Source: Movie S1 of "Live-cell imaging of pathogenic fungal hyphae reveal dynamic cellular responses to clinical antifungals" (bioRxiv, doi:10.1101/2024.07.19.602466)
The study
The authors grow hyphae of the fungal pathogens Aspergillus fumigatus and Candida albicans in microfluidic chambers, perfuse them with clinically relevant concentrations of the antifungals Caspofungin or AmBisome, and film the live cells.

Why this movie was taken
It is an enlarged view of one A. fumigatus hypha (hypha 'c') and its surroundings from the larger Movie 1, including the basal compartment that contains the mother spore. The strain (ATCC 46645) expresses cytosolic YFP. Spores were pre-germinated into hyphae, then perfused with Caspofungin at 0.5 µg/ml (the minimum effective concentration) in RPMI-MOPS at 37 °C. Left: DIC (transmitted light), with yellow arrows added by the authors to mark a site of interest. Right: cytosolic YFP, shown in red pseudocolour; fluorescence stacks (7 planes, 3 µm apart) were projected. Frames are 15 min apart; the printed clock runs from 0.00 to 3.00 hr. It is not stated how this clock relates to the start of drug perfusion. No scale bar is given.

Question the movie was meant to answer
How do the individual compartments of a hypha, in shape and cytosolic fluorescence, behave over time during Caspofungin exposure?

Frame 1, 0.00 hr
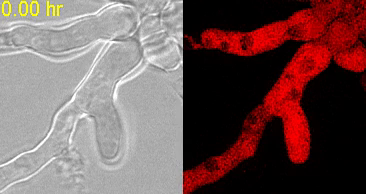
These hyphae of *A. fumigatus* are tubes of shared cytoplasm, divided by septa whose central pores normally let cytoplasm pass between compartments. Turgor pushes outward on the wall, while tips and new branches extend by delivering wall material and the synthases that build it. Caspofungin inhibits one of these, the β-1,3-glucan synthase Fks1, so wall under construction should be weakest at growing tips and branch sites. In other work, Woronin bodies plug septal pores after damage, and *A. fumigatus* lacking them is more sensitive to caspofungin (PMC5345055). The experiment asks how each compartment fares; because the YFP is cytosolic, retained signal reports an intact membrane and sudden loss suggests lysis.

The companion film of the same colony places this moment 2 h after its drug-added label appears, so the compartments are already stressed. The central compartment, most likely the basal one that holds the mother spore, is intact: YFP fills it and its short, blunt side branch, excluded only from round organelles that are probably vacuoles. The hypha beyond the branch has about half that YFP, with a sharp step at their septum. The granular material outside its wall is its own spilled cytoplasm: half an hour earlier, in the companion film, this compartment narrowed, lost part of its YFP and ejected that material. It is therefore a survivor of partial lysis. The neighbouring hypha's distal YFP is broken up by similar earlier damage.

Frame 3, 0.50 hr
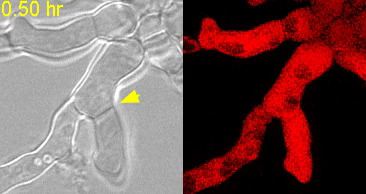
The side branch is still growing, and by the end of the interval a cross-wall shuts off its base. The branch lengthens by roughly a third while staying full of YFP, so its membrane is intact. Its end broadens and gains a lateral shoulder, which suggests that growth sites are spreading or splitting, probably as Fks1 inhibition weakens new apical wall.

At the arrow, where a large vacuole sat at 0.25 hr, a thin line now spans the branch neck, most likely a new septum, normally built behind a contracting actomyosin ring. YFP is similarly bright on both sides, so nothing here shows whether the pore is open or plugged. In other work, *A. fumigatus* mutants without septa suffer widespread hyphal damage under echinocandins (PMC8376064), so septa confine the injury.

The dimmer hypha is recovering from its partial lysis. Near its septum its YFP rises by about a third, while the central compartment changes by only about 5%, so this is not a general change in focus or brightness. The wall breach has probably resealed, letting the compartment rebuild cytoplasm and turgor. Its cross-wall shows clearly at the step in signal. The neighbouring hypha's bright compartment sends out a short lateral bud, so it too is alive and growing.

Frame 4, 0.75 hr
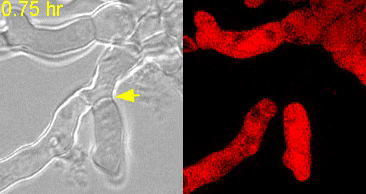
The central compartment has lysed, while both compartments beyond its septa survive. It loses essentially all its YFP within one 15-min interval, its wall collapses to a narrower, creased shell as turgor is lost, and fresh granular material, most likely expelled cytoplasm, lies outside its basal part. The rupture point is not resolved; Fks1 inhibition probably left a weak patch of wall there.

The branch and the dimmer hypha keep their YFP, so their septal pores must have been closed, or sealed quickly enough to prevent major loss, probably by Woronin bodies. Both septa now dome into the empty compartment: with no opposing pressure, the survivors' turgor pushes them outward. The new branch septum was therefore complete enough to bear that load.

The branch has stopped lengthening, perhaps from a brief pressure drop or the loss of supply from behind. The neighbouring hypha's bud continues to extend. The resemblance of the new debris to the older granular patch strengthens the reading of an earlier rupture.

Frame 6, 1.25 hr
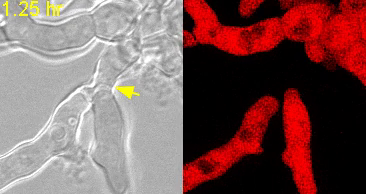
The surviving branch has resumed growth and now appears to be regrowing into its dead neighbour. Its far end pushes out a narrower extension from one side of the blunt tip, so the earlier arrest was only a pause. Its septal dome holds nearly still until 1.00 hr, then advances as a tapered, YFP-filled tip past the old septum line, inside the empty wall. That delay and tapering favour new polarised growth over further passive bulging, and probably mark the start of intrahyphal growth, with vesicles and wall synthases redirected to the septum. In other work, intrahyphal tips arise from the last septum and refill a burst apical compartment (PMC11069582); this one grows the opposite way, back toward the spore end.

A rounded YFP-filled bud also appears from the basal region by 1.00 hr and enlarges. It overlaps the other end of the collapsed compartment, so it may be invading too, although overlap in projection cannot prove it.

The dimmer hypha has regained much of its cytoplasm. Near its septum its YFP is now about 1.5 times its starting level and the tube is wider, while the branch and the neighbouring hypha stay nearly constant, so focus does not explain the rise. It starts a small lateral protrusion, a sign that polarised growth has returned, but its septal end barely advances. The basal cells brighten abruptly at 1.25 hr, which may be partly focus. No further compartment visibly lyses.

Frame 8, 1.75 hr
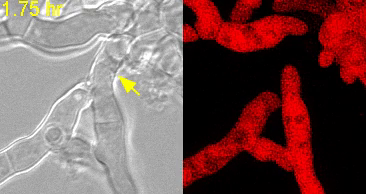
A second compartment has lysed, and its neighbour is now growing into the remains. By 1.50 hr the rounded compartment joining the neighbouring hypha to the basal region loses nearly all its YFP, and debris outside the walls spreads. The adjoining compartment stays bright: its septal end first rounds outward, then by 1.75 hr sends a narrower finger into the emptied space. This repeats the bulge-then-tip sequence and strengthens the intrahyphal-growth reading.

The original invader keeps advancing inside the old wall, narrower than its parent branch. Behind it, a new cross-wall spans the branch, and others appear in the neighbouring and dimmer hyphae. This septation probably limits how much cytoplasm the next rupture can cost.

The basal bud suggested earlier as a second invader fades with the lysed compartment, so it was probably part of it; a different small bud now emerges from surviving basal cells.

The dimmer hypha's protrusion becomes a true branch, meeting or crossing the invader's parent branch. The YFP difference persists, so fusion is not shown.

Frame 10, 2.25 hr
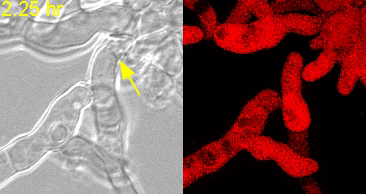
The newly divided branch has been cut in two by lysis, and its new septum saved the invading part. By 2.00 hr the distal compartment keeps only about 40% of its YFP, presumably trapped cytoplasm, while the compartment behind the cross-wall stays bright and domes into the emptied end. This supports the earlier suggestion that septation limits losses. The curved lines now stacked inside the survivor may be further septa.

The invader's tip broadens and stalls as its sister lyses, then resumes growth inside the old wall by 2.25 hr, making its largest single advance so far. This resembles the branch's earlier pause and suggests a brief loss of pressure or supply.

The dimmer hypha's branch keeps its YFP and extends past the lysed branch, so it probably crossed rather than fused.

In the neighbouring hypha, the finger reaches the basal region. The compartment on the other side, which carries the lateral bud, loses about two-fifths of its YFP and narrows by 2.25 hr, while the survivors on both sides round toward it. It has therefore lost turgor and cytoplasm, but unlike the central compartment it was not emptied, so this is probably a partial lysis. Basal buds keep elongating.

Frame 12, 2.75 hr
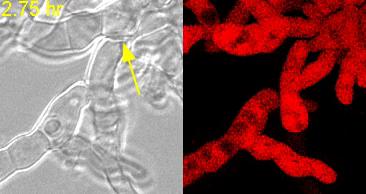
The intrahyphal invader has nearly crossed the dead compartment, and no compartment visibly lyses in this half hour. Its tip advances most by 2.50 hr, then slows and flattens where the old wall meets the basal region, probably because a septum or wall blocks it. YFP overlap there does not show fusion.

The basal bud now meets or crosses the invader. A dim projection on the invader's flank at 2.75 hr could be a new branch or an out-of-focus hypha passing behind.

In the neighbouring hypha, the compartment that dimmed by 2.25 hr survives. By 2.50 hr it has swollen back toward its former width around a large dark body, probably a vacuole, and the YFP at its base holds near 60% of the earlier level. It has probably resealed and regained turgor, as the dimmer hypha did; nothing shows another survivor invading it. A dim bud begins to show beneath this hypha at 2.75 hr, in line with paired oblique walls that cross the tube, probably those of another hypha passing over or under it.

New straight cross-walls divide the neighbouring hypha's bright compartment, and another forms behind the dimmer hypha's branch, which keeps elongating, so growth and subdivision proceed together under Fks1 inhibition.

In the lysed distal branch the last YFP residue fades, supporting trapped cytoplasm that is leaking away or being degraded rather than a living compartment.

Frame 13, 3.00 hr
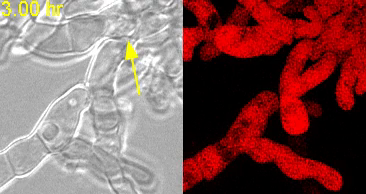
The survivors are still growing as the movie ends, and no further compartment visibly lyses. The intrahyphal invader was only briefly held up: its flattened tip now rounds and curves along the end of the old compartment toward the basal region, as the arrow follows it. This weakens my suggestion that it was simply blocked; the tip probably redirects wall delivery along the barrier. YFP overlap still leaves penetration or fusion undecided.

The dim flank projection enlarges, and a matching bulge appears outside the old wall in DIC. It may be a new, partly out-of-focus branch, although a hypha emerging from behind remains possible. The dim bud beneath the neighbouring hypha grows and brightens in line with the oblique walls that cross the tube, so it is most likely the tip of a hypha that has passed across rather than a branch of the tube itself. The diagonal bud widens and merges in projection with the invader, so its connection remains unclear.

The dimmer hypha's branch and the basal buds keep elongating with YFP retained. Over these three hours, Caspofungin exposure is accompanied by loss of individual compartments, while septum-bounded survivors branch and reoccupy emptied walls, and partly lysed compartments recover.

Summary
The hyphae of *A. fumigatus* are turgid tubes whose septa let each compartment live, die or recover separately. The clip opens 2 h after the drug-added label in the companion film, with the dimmer hypha already recovering from a partial lysis half an hour before; its YFP near the septum rises about 1.5-fold by 1.25 hr, it widens, and it branches. The side branch walled itself off by 0.50 hr. By 0.75 hr the central compartment behind it, most likely the mother-spore compartment, had lost its YFP and collapsed, while survivors on both sides kept theirs and their septa domed into the space. Their septal pores were therefore closed or quickly sealed, probably by Woronin bodies. From 1.25 hr the branch grew a tapered tip backward into the dead compartment. A second compartment lysed by 1.50 hr, and its neighbour grew into it by 1.75 hr. By 2.00 hr the distal part of the branch lysed, but a cross-wall formed by 1.75 hr saved the invading part. Another compartment partly lysed by 2.25 hr and then swelled back. By 3.00 hr the invader had reached the far end of the old wall, and branches and basal buds were still elongating. Weakened wall at sites of construction probably explains the ruptures, though none was resolved.

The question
The movie answers the question well for one hypha. Compartments follow three courses: complete lysis, partial lysis with recovery, or survival with growth, branching and invasion of emptied walls. The 0.00 and 0.75 hr frames show the first loss and the dimmer hypha's recovery; 1.75 hr shows two survivors regrowing into emptied walls; 2.25 hr shows the branch divided by lysis; 3.00 hr shows continued growth. This clip has no untreated control, but in the companion film the untreated colony showed no comparable sudden YFP losses over the same hours, apart from one small change at the very end, whereas the treated colony lost many compartments. That supports attribution to Caspofungin, from one colony each. One field cannot give frequencies, and overlap hides the basal region.

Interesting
First, survivors paused when a neighbour lysed: the branch by 0.75 hr and the invader at 2.00 hr, both resuming within the next 15-min interval. A brief pressure or calcium disturbance could disrupt tip secretion. I am moderately unsure, given the sampling. Faster imaging with a calcium reporter and laser puncture of one compartment would test it.

Second, some injured compartments recovered and others did not. The dimmer hypha regained YFP and width, and the neighbouring hypha's partly emptied compartment swelled back, while the distal branch faded after losing more. The amount of cytoplasm left, or how fast the breach reseals, may decide. The dimmer hypha also faced the same dead compartment as the branch but did not invade it, perhaps because it was still recovering. The differences are clear, the causes speculative; graded laser wounds with markers for membrane repair and secretion would test them.

Third, cross-walls appeared in several compartments after the first lysis, and curved lines stacked inside the invader's parent may be more. In other work, echinocandins increase septation in *A. fumigatus* (PMC10964416, PMC11069582), so the drug may induce these. Whether a neighbour's lysis adds to this is unknown; chitin staining and septum counts near and far from lysed compartments, with and without drug, would distinguish the two.

